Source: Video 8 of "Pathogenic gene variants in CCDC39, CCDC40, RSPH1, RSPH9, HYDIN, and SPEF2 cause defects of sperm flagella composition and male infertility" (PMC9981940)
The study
The authors examine sperm and airway cells from men with variants in genes for parts of the axoneme, the microtubule core shared by motile cilia and sperm flagella. They use semen analysis, high-speed video, immunofluorescence and electron microscopy, with healthy donors for comparison.

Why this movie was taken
It is the high-speed video for one man, probably individual SP-24, who carries two different variants in SPEF2 (c.910C>T and c.2629del). SPEF2 encodes a protein of the apparatus associated with the central microtubule pair. The sample is 10 µl of liquefied ejaculate, filmed at 37°C with a 20x or 40x objective. Single panel, grey-scale transmitted light, no fluorescent marker. The frames carry no labels, clock or scale bar; frame interval and scale are not given.

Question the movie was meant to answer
Do the sperm and their flagella move in this sample, and if so, how?

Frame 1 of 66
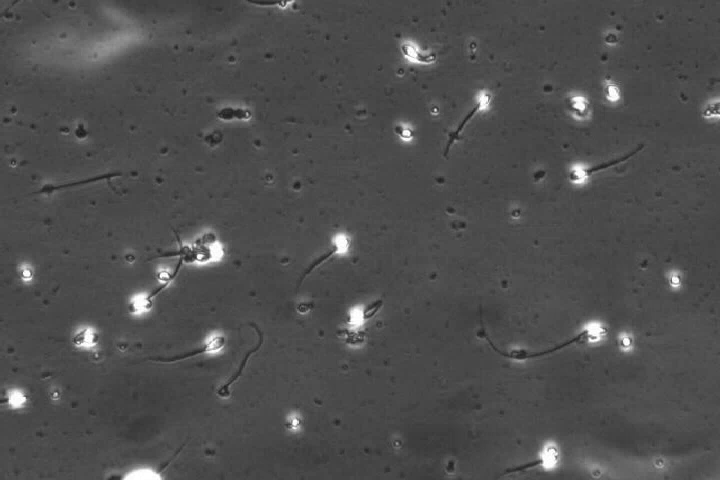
The cells here are human sperm in liquefied semen, each normally a compact DNA-carrying head that is pushed by one long flagellum. In a healthy flagellum, dynein arms powered by ATP slide neighbouring outer doublets against each other; the central pair and radial spokes help coordinate which dyneins act, so sliding becomes a bend that travels toward the tip. From other work, SPEF2 belongs to the C1b projection of the central pair and, in mice, is also needed while the spermatid builds its tail, so its loss could harm both beat control and flagellar assembly.

In this sample assembly already looks faulty. Several heads, bright and refractile in this optics, carry tails only a few head-lengths long, and some look thick and stiff; one short tail bears a knot partway along. One cell has a longer, curved flagellum with two swellings, perhaps retained cytoplasm or disorganised sheath material, and another ends in a hook. Tails leaving the focal plane could look falsely short, but so many stubby ones suggest real truncation. The small round bodies are probably seminal debris or cell fragments.

A single frame cannot tell a frozen bend from a beating one. The movie will test whether these flagella bend, propagate waves or propel their cells.

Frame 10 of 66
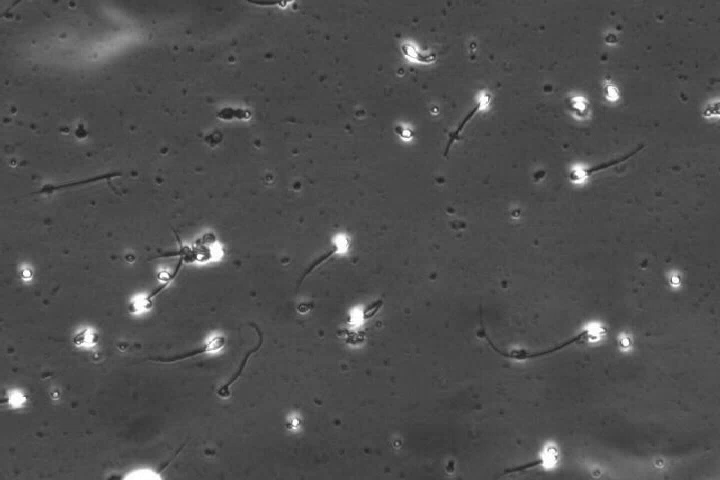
None of these flagella beats over this interval. The hooked tail and the stubby, stiff ones keep the same bend from frame to frame, and no head rocks or advances. The one faint exception is the shaft of the long flagellum between its head and first swelling, which bows outward by about a tenth of its own thickness around frames 4 and 8 and springs back, with no wave running toward the tip. Dynein-driven sliding is therefore either not happening or not being turned into a travelling bend. A few loose bodies, including the one beside that cell's head and one of the bright pair, creep the same way by less than a tenth of their width; such slow shared movement looks like fluid drift, not stirring by a tail.

The frame interval is unknown. Human sperm can beat about 20 times per second (PMC5680276). In this study's film of swimming sperm, tails take a new shape at nearly every frame, so if this film has the same rate, nine intervals span several beats. Slow or occasional twitching remains possible. Stillness alone also cannot separate a faulty axoneme from dead cells, because no viability marker is present.

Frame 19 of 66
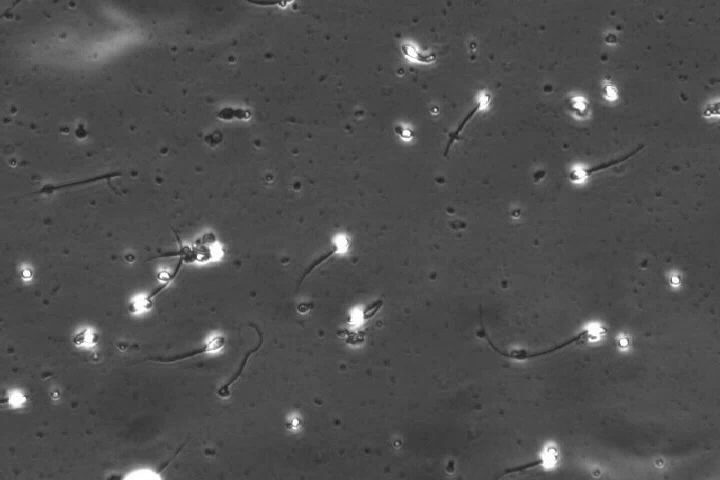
The flagella still do not beat: no tail passes a bend toward its tip, and no cell gains ground. Two do move slightly. A filament that ends in a small knob and runs out of the field, probably part of a tail, jerks sideways by nearly its own thickness around frames 10 to 12 and then settles partway back, while its knob stays put. The long flagellum's proximal shaft flattens by about a tenth of its thickness near frame 18. Neither movement is rhythmic or resolved as a wave, so they could be passive quiver of a loosely held, floppy shaft, a tug from the fluid, or a feeble dynein twitch.

Heads stuck to the glass could stop cells from swimming, but a working axoneme would still lash its free tail around an anchored head, and none does. A few small bodies go on drifting the same way, each by about a tenth to a sixth of its width, as slow flow would carry them. Most specks and all the heads stay fixed.

A central-pair defect that leaves dyneins uncoordinated would fit, as would a badly assembled axoneme, but so would cells that are dead or out of ATP. The thin sinuous tail is longer than the stubby ones and just as still, but it ends in a small dark knob instead of a bright head, so it may be a detached flagellum and says little about intact cells.

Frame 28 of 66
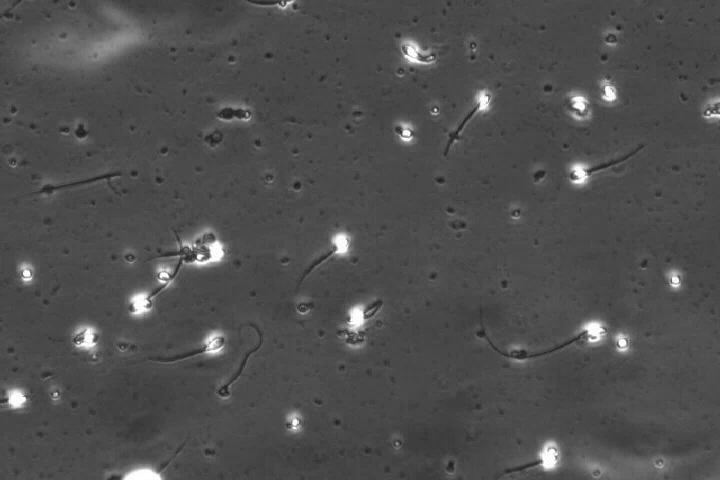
The sperm remain immotile: no flagellum passes on a bend, including the thin sinuous tail, and no head rocks or advances. The proximal shaft of the long, two-swelling flagellum again shifts both ways by about a tenth of its thickness, and the filament leaving the field quivers weakly. These irregular movements propel nothing.

Two of the small round bodies, one beside the head of that long-tailed cell and one of the bright pair, move by a fraction of their own width in the same direction as before, while the nearby sperm stay put. Repeated steps in one direction fit slow drift of the fluid better than thermal jitter, which would also reverse. They suggest that the semen is fluid enough to carry loose particles. A stiff, unliquefied gel is therefore a less likely reason for the stillness, although the heads and most tails may be stuck to the glass. The fault more probably lies in the cells, as failed axonemal bending or as lost viability or ATP, which this movie cannot separate.

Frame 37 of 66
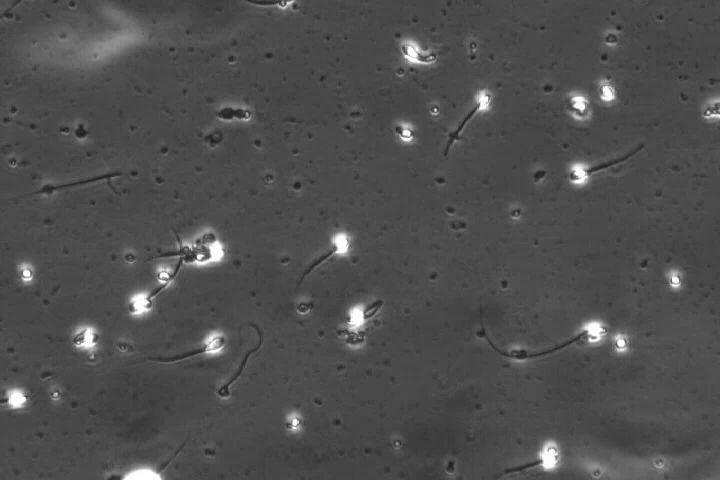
The sperm remain immotile. No flagellum forms or passes on a bend, and no head rocks, though the long flagellum's proximal shaft still flexes both ways by about a tenth of its thickness. The filament leaving the field is almost quiet. Both ends of the flexing span, at the head and at the first swelling, stay fixed, as if the shaft were held at two points and free between them.

The loose bodies keep to one course: the one beside the long-tailed cell's head, one of the bright pair and several small, fainter ones all drift the same way. This shared, steady movement fits slow flow, not jitter or stirring by a beating tail. Most other small bodies do not move at all, so they, like the sperm, are probably settled or stuck on the glass.

The long flagellum joins a bright head and does not beat either, so truncation alone still seems an incomplete explanation. Its failure could reflect disordered axonemal structure or control, but loss of viability or ATP remains possible.

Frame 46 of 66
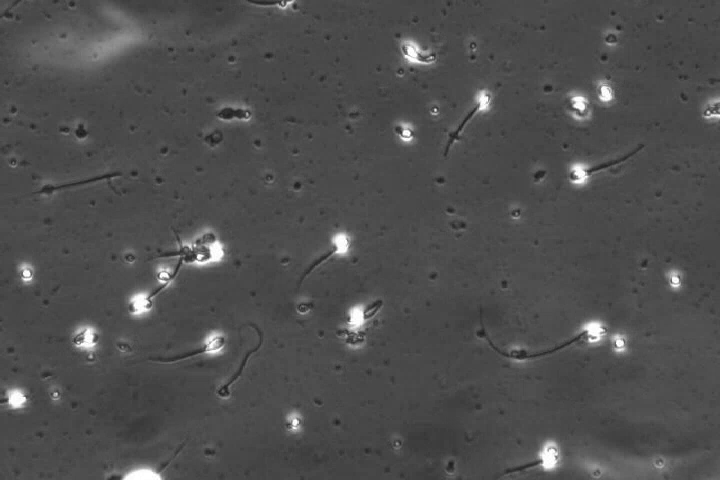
The sperm remain immotile. Sampling every frame shows no full beat hidden between our views. The nearest thing is the long flagellum's proximal shaft, which bows outward by up to about a fifth of its thickness at frame 45 and partly recovers in the next frame. Neighbouring parts of the span move almost together and no bend is seen running to the tip. The filament leaving the field also wavers slightly. The thin end of the long flagellum, beyond its second swelling, shows no clear movement, although a weak or partial beat might have survived there even with a stiff shaft or an anchored head.

The loose bodies, including the one beside that cell's head and one of the bright pair, continue their slow, parallel drift while the adjacent sperm do not follow.

Propulsive beating therefore fails in every visible tail, short or long, over the time seen. That fits a severe axonemal or assembly defect, but the movie still cannot exclude cell death or ATP depletion, or tie the failure to SPEF2 loss.

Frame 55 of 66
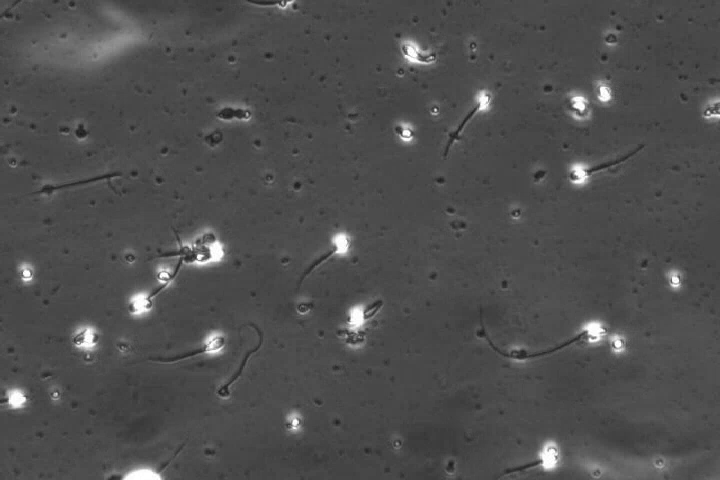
The sperm remain immotile: no flagellum beats and no head advances or rocks. The long flagellum's proximal shaft shows its largest and most sustained flexing so far, staying bowed outward by up to a fifth of its thickness for a few frames, nearly recovering, then bowing again before it returns by frame 55. The filament leaving the field also shifts sideways and back. The loose bodies, again including the one beside the long-tailed cell's head and one of the bright pair, drift on steadily.

This flexing needs an explanation. A normal human flagellum, with its microtubules and outer dense fibres, is probably too stiff for heat alone to bend a short span this far. The shaft may be unusually floppy because it is badly built, the moving fluid may tug it, or a little dynein activity may survive without producing a wave. Its irregular timing argues against an organised beat. A tail stuck along its length could hide similar weak activity, so the other tails' greater stillness does not prove that their motors are dead. A shared failure of propulsive bending, from axonemal defects, cell death or lack of ATP, remains the likeliest reading.

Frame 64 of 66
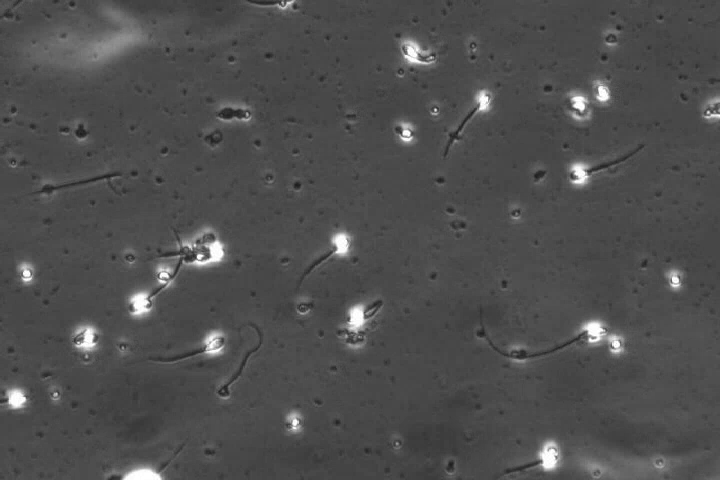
The sperm stay immotile to nearly the end of the movie: no flagellum beats, no head rocks, and the thin end beyond the second swelling of the longest tail holds its curve. The same flagellum's proximal shaft still bows outward by about a tenth of its thickness near frames 61 to 64, and the filament leaving the field wavers, but neither makes a wave. Loose bodies, again the one beside that cell's head and one of the bright pair, keep drifting in one direction.

The depth of this failure is itself a clue. In Chlamydomonas, losing the C1b projection halves the beat frequency and leaves the waveform normal (PMC7999657), so a missing SPEF2 regulator alone might be expected to leave real, if slow, beating. An absence of beating together with short, thick and knotted tails probably points to flagella that were badly built in the spermatid. Mouse Spef2 mutants have highly disorganised sperm flagella, with similar defects reported in men and pigs (PMC7999657); pigs with a Spef2 insertion have short, immotile tails (PMC5770417). Cell death or lack of ATP remains possible; a viability stain and electron microscopy would help separate these.

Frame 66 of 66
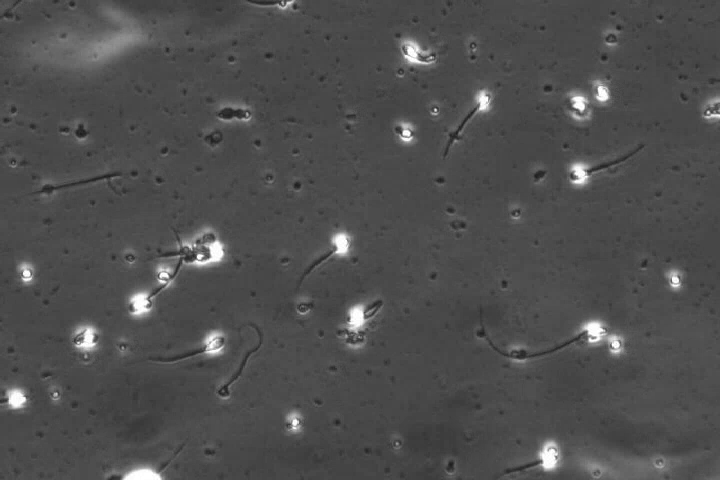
The sperm end the movie immotile: over these last frames no flagellum beats and no head rocks. The long flagellum's proximal shaft relaxes to about its starting curve, and the loose round bodies creep on at the same slow pace. Two more frames add little, but they complete the answer for this field: none of the visible tails, short or long, makes a propulsive beat.

The fixed curves and the short, thick and knotted tails together favour flagella that were probably misbuilt in the spermatid, so that dynein activity, if any remains, cannot become a travelling bend. Poor SPEF2 function could explain both defects, but the movie shows neither the protein nor the axoneme, and dead or ATP-depleted cells would also fail to beat. One field of unknown duration also cannot exclude rare twitching or motile sperm elsewhere in the ejaculate.

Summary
A sperm swims when ATP-powered dyneins slide the outer doublets of its flagellum and the central pair and spokes help turn that sliding into a travelling bend. None of the flagella resolved here does this. From frame 1 to frame 66 the hooked tail and the short, thick ones keep their curves, and no head rocks or swims; real time is unknown. Two filaments are not quite still. The longest flagellum flexes irregularly between its head and first swelling, by up to about a fifth of its thickness, most around frames 45 to 54. A filament leaving the field, probably part of a tail, jerks by nearly its own thickness around frames 10 to 12 and wavers afterwards. Neither shows a travelling wave or moves a cell.

The loose body beside the longest-tailed sperm's head and one of the bright pair move steadily in the same direction by similar amounts, ending about one body width away. Several small, fainter bodies share this course. That is slow drift of the fluid, not mainly thermal jitter. The sperm and most small specks stay put within it and are probably held by the glass, so stuck tails could hide weak dynein activity. Misbuilt flagella still seem likely, but are not proven.

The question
The movie answers the question clearly for propulsion in this field: the visible sperm do not swim and their flagella do not beat. The only tail movements are the two small, irregular ones, which are far from the tail changes seen at nearly every frame in this study's film of swimming sperm. Drifting loose bodies show that the recording is running and the fluid can flow. Their common, steady course also argues that no beating tail is driving them.

It answers only partly for the man's sperm as a whole, because one field of unknown duration could miss rare motile cells or slow twitches. It does not explain why: axonemal defect, adhesion, death and ATP loss remain open, and SPEF2 is not seen.

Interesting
First, the longest flagellum's proximal shaft quivers while its head, its first swelling and the other measured tails stay still. I am fairly sure of the movement, which is small but follows the shaft, and unsure of its cause. A floppy shaft moved by heat or fluid, or residual dynein activity, could do it. A longer film at higher magnification, with and without a dynein inhibitor, would separate these.

Second, loose bodies drift together while sperm and most specks stay fixed. Adhesion probably holds them, perhaps helped by dead or damaged sperm membranes, although slower flow near the glass could contribute. I am fairly sure of the drift, less sure of adhesion. Non-stick coated chambers, a viability stain and gentle flow would test it.

Third, the longest flagellum carries two separate swellings, and another tail bears a knot. They could be retained cytoplasm, misplaced mitochondria or disordered fibrous sheath, or attached debris. I am moderately sure they belong to the tails, since they keep their places, but stuck debris would too. Mitochondrial and AKAP4 staining with electron microscopy would separate these.

Fourth, the sinuous tail and a thicker, straight one each end in a small dark knob instead of a bright head. They may be headless flagella, suggesting a weak head-tail junction, but small or defocused heads are possible. My confidence is low, from two examples. DNA and centriole staining, with counts of headless tails against healthy donors, would test it.

